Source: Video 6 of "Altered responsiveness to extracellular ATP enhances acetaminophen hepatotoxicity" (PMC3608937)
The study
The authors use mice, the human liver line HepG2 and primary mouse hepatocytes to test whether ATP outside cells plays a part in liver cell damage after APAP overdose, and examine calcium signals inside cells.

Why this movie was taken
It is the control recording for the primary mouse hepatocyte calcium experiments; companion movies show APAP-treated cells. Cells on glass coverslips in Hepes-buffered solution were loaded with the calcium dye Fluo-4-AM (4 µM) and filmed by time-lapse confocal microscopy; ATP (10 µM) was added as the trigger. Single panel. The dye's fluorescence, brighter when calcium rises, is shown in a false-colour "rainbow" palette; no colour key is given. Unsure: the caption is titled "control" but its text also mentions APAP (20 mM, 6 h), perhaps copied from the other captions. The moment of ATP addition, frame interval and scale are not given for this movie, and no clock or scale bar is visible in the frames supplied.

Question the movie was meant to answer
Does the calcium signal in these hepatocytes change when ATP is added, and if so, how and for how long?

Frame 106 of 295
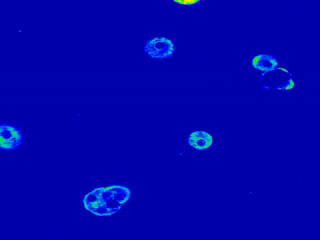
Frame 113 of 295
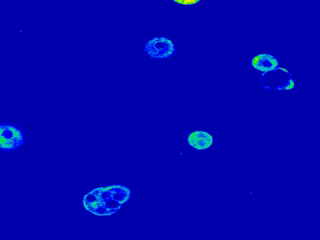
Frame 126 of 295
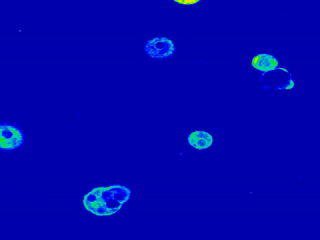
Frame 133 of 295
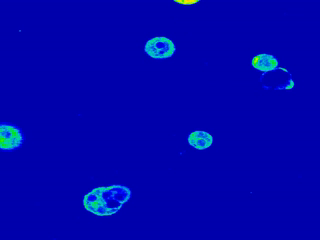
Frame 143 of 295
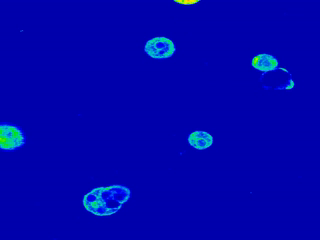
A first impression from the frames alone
The first cell to respond recovers slowly, while a later responder recovers first. Seen: the small cell rises first but is still above its pre-response level at the end, despite fading. The larger lobe starts later and returns to its earlier level relative to the neighbour lobe by about frame 228. Inference: one shared stop signal, such as hydrolysis or washout of bath ATP, would not by itself give this order. Each cell probably sets its own balance of entry, pumping and desensitisation. Dye fading and unequal loading limit the comparison.

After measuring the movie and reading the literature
Liver cells recover from ATP at different speeds
In one recording of five responding liver cells, the first cell to light up after ATP was still well above its resting level at the end once dye fading was allowed for, while a cell that lit up third was back to rest.

What cannot be tested comes first. Nothing in this material separates pumping, entry and desensitisation; local ATP was not measured; the dye is not ratiometric; and there is one untreated primary-hepatocyte field with five responding cells.

Within that field, the observation holds. The small isolated cell responds first (frame 106), then the pair cell (113), the larger lobe of the double profile (123), the left cell (126) and the top cell (133). The smaller lobe of the double profile never responds and fades along one curve, so it serves as a fading reference. Against it, 4 of 5 cells end above rest (2.00, 1.60, 1.43 and 1.21 times) and 1 of 5, the larger lobe, is back (1.04). By frame 228 that lobe keeps 4% of its rise and the small cell 80%. Measured on fixed pixels that were bright beforehand, the order is unchanged across four palette readings and two fading references.

Several measurements pull the other way. The small cell's optical section grows about 11% at onset. Its nuclear signal falls from 6.9 to 4.9 times its earlier level, and under a hue reading its core keeps only about two thirds of its rise. Slow recovery is therefore secure; a flat plateau is not.

Nor is there a rule that early cells recover late. The last responder here also stays high. Onset does not predict recovery in 14 separable APAP-treated cells (rho near 0) or at 86 HepG2 sites (rho -0.10). In S10 the trend is opposite (rho +0.63, n=8, p 0.10), but that movie has global dips. HepG2 control sites essentially all return to baseline, so lasting elevation does not extend to them.

Cell-specific decay remains the best reading (0.6). Unequal local ATP, or a shared decline read through different receptor sensitivities, is not excluded.

Figure 5C plots this kind of spread, down to about 50-95% of baseline, while the text says cells returned to baseline in 60 seconds. I found no fading correction in the passages read. In this field the apparent return is partly dye loss. Similarly, in S10 2 of 2 non-responding objects dip with the responders, as the traces in Figure 5D do together.

Hepatocyte individuality (PMC6180170) and lasting elevation in 10 uM ATP (PMC3151261, kidney) are known. What remains new is small: a five-cell order mismatch and a caution about an uncorrected baseline.

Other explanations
1. Dye fading alone (below 0.05). Against: near-equal fading before ATP and a silent lobe on one exponential; a brightness-selected fading reference gives the same order. Not excluded: calcium-bound dye may fade at a different rate from calcium-free dye.

2. Lasting shape or optical-section change in the small cell (0.15 as main cause). For: section about 11% larger from onset; dim pixels rise more than bright ones (2.39 against 1.05 raw). Against: pixels bright beforehand still end 1.4-2.2x depending on palette.

3. Local differences in ATP arrival or removal (0.15). For: onsets spread over about 27 frames; ATP was not measured. Against: adjoining lobes differ; onset does not predict recovery. Not excluded.

4. One stop signal acting equally on all cells: does not fit alone, since curves do not turn down together. A shared decline read through different receptor sensitivities is not excluded and overlaps with the cell-specific reading.

5. Palette non-linearity or saturation (below 0.1 for the ordering). It does matter for flatness: the apparent plateau depends on the palette reading.

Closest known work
Nearest opened: PMC6180170 (passages). Mouse liver lobules, 1300 hepatocytes; individual heterogeneity in signalling components is linked to differing calcium responses, and separated hepatocytes spike asynchronously. Same: hepatocytes differ individually. Differs: tissue, hormone-driven spiking, no decay after ATP. Left as new: only the order mismatch and the fading-corrected residual in five cells.

PMC3608937 (source; passages and figures opened): same movie; raw spread plotted, summarised as return to baseline.

PMC3151261 (passages opened): kidney cells in 10 uM ATP hold a plateau for 10 min that ends on ATP removal and needs external calcium. Same: lasting elevation at the same dose. Differs: tissue, ratiometric dye, fairly uniform cells.

PMC5813502 (not opened; abstract opening): adipocytes, 100 uM ATP, transient then sustained phase needing external calcium.

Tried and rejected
An 'early onset, slow recovery' rule: not supported (main n=5 rho -0.10; S9 n=14 rho near 0; S7 86 sites rho -0.10; S10 n=8 rho +0.63).
A strictly flat plateau in the small cell: withdrawn as a firm claim, since hue mapping, whole-cell and nuclear traces all decay somewhat.
S9 cells 1 and 17 dropped as merged regions; S9 cell 11 dropped as a silent reference in the main rerun because it rises 1.24x. In 4-6 of 14 S9 cells the half-decay is not reached by the end.
Ghost cell as fading reference: rejected, fades about three times faster.
Whole-field drift: rejected.
Top-edge cell: cut off and noisy, not counted.

